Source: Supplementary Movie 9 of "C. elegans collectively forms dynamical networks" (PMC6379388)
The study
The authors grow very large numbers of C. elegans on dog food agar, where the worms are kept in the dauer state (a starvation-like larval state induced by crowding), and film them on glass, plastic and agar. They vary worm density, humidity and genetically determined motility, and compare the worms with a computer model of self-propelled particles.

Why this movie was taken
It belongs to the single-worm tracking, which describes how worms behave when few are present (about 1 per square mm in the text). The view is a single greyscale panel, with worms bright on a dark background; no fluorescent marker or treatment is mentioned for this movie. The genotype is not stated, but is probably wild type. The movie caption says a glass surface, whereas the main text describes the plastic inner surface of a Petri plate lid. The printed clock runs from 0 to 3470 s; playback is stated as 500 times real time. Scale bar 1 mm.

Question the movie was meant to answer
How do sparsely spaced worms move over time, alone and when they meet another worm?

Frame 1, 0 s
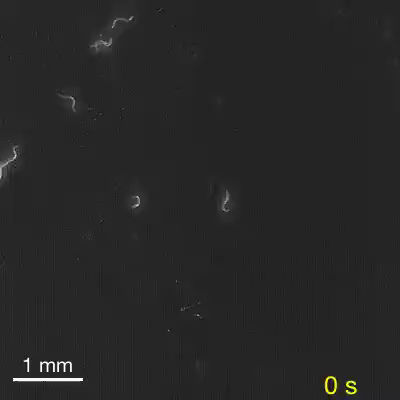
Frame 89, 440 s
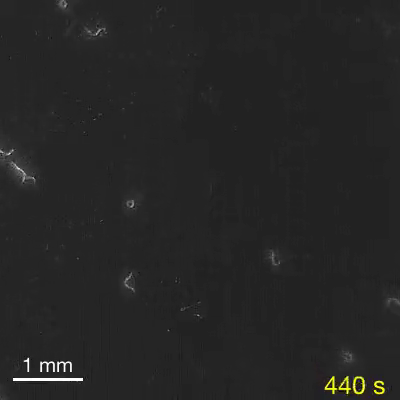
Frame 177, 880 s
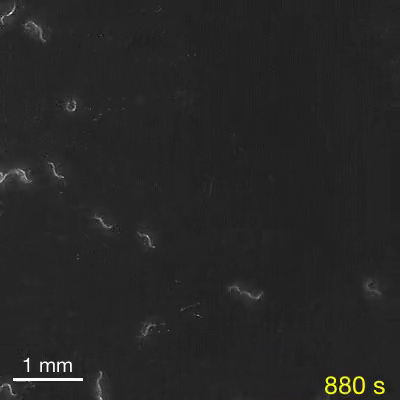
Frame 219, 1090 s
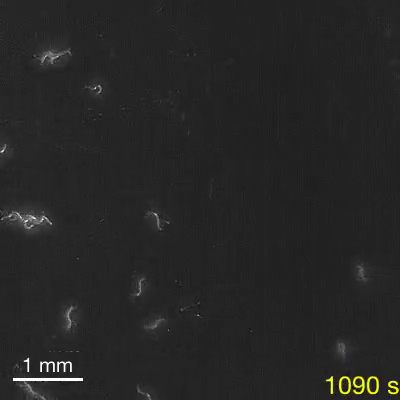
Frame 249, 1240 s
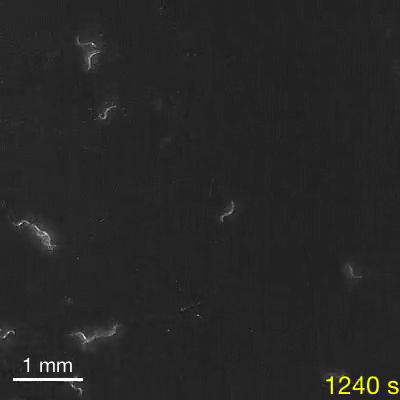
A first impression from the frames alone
Loops and arcs share one sense of rotation across different worms. In the movie-wide tally made earlier, 48 of 60 strongly turning stretches ran clockwise as viewed. Radii ranged from about 0.15 to 0.7 mm. A worm crawls on its side, so a constant dorsal or ventral bias makes its circling sense depend on which side is down. A population lying on left and right sides at random should give about equal numbers of both senses. The excess therefore suggests a side preference, a left-right asymmetry in the body or gait, or a shared external cause. Stretches from the same animal are not independent, so the number of biased worms is smaller than 60.

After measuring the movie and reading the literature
Sparse worms mostly circle clockwise in one movie
In one recording of sparse nematodes, 15 of 18 groups of tracks that clearly turned did so clockwise as filmed, but worms in the one comparable movie leaned the other way, so this is not shown to be a general handedness and its cause is untested.

The general claim fails its only available repeat: worms in Supplementary Movie 2 lean anticlockwise, with 7 to 9 of 24 to 27 merged clusters clockwise. What follows concerns one film.

Nematodes crawl on their sides, so a worm that bends slightly more to belly or back walks in circles whose sense depends on the side that is down. Random sides should give both senses equally. In Movie 9, 27 of 32 clearly turning tracks were clockwise. Because one animal can give several tracks, I merged all that might be the same worm: 15 of 18 turning clusters were clockwise (p = 0.0075), or 16 of 21 with no threshold (p = 0.027). Among nine worms visible together at 3230 s, eight were clockwise; other instants ranged from 2 of 3 to 5 of 5. Debris is still, and the lean appears in every third of the field and hour.

The strength depends on method. Unfiltered headings give 30 of 43; an exclusion-free turning measure gives 20/26, 23/26 and 17/23 clusters at three time lags, and one thresholded version falls to p = 0.078. One long track contributes a large total that vanishes without filtering, though its sense is clockwise in the exclusion-free measure. Direction is therefore better supported than magnitude.

Most worms keep their sense from one 100 s block to the next. That is expected of a side-linked bend, but it also means that few animals can tilt a whole film by chance. Opposite leans in two films fit that reading, as they fit a bias reversed by surface, wetness or viewing face. I cannot separate these: side down and head end are unresolved, genotype is unstated, and the glass or plastic surface is described inconsistently. A roller-marked strain is possible since the tracking strain was transgenic, though nearly straight tracks argue against it.

The paper reports both senses and a mean rotation near zero, but its standard error, 0.019 rad/s from 12.8 s per worm, exceeds the 0.012 rad/s measured here. Fig. 3d shows only clockwise loops, without comment. The nearest paper opened reports right-handed mating turns in males and no striking bias in dauer nictation.

What is left is a film-specific excess, probably real, of unknown cause. The test is several sparse films of stated genotype, scored once per worm with side down recorded and the surface viewed from both faces.

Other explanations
1. Few independent animals, each with a persistent random sense, so films lean either way by chance. For: opposite sign in Movie 2; cluster p only 0.027 to 0.0075; lag 50 s with threshold 0.078. Against: 8/9 worms at 3230 s are distinct animals. About 25%.
2. Shared external cause (flow, wall tilt or curvature). For: one film, surface uncertain. Against: fixed debris, separate circle centres, similar curvature in each third of the field. Air or film flow was not measured. About 20%.
3. Roller transgene or strain. For: Methods mention a transgenic marked strain for single-worm tracking and name no co-injection marker. Against: some long nearly straight and some anticlockwise tracks. Genotype not stated. About 15%.
4. Time aliasing or tracking artefact. Steps are shorter than a body, the measures treat both senses alike, and the same kind of measure gives the opposite sign in Movie 2. Unseen reversals remain possible. About 5%. A mirrored image would swap the sense without removing the bias.

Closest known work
PMC3531390 (opened by keyword) is nearest: N2 males turn right-handed in mating, affected by the side lying on the agar; no striking handedness in dauer nictation or pirouettes. Same: population motor handedness. Differs: behaviour, sex, surface. PMC3818405 (opened by keyword): single worms keep headings with no preferred plate direction; rotation sense not in the passages read. PMC6379388 (source, opened): same circling, both senses, no count. PMC2982830: listed only, not opened. Left as new: one film's count of circling sense in sparse worms. I did not find it in seven searches of titles and abstracts, which is a limited search.

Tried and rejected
Image drift: rejected. Confinement to one region or epoch: rejected. Dependence on smoothing, threshold or step exclusion: direction holds, strength varies. Domination by two clusters: bias remains without them. Generality: not supported; Movie 2 leans the other way. The 0.0007 comparison with Movie 2 treats tracks as independent and used slightly different filters, so I do not rely on it. Movies 1, 3 and 8 unsuitable. Not tested: side down, head end, reversals, film flow. A check failed on a syntax error.

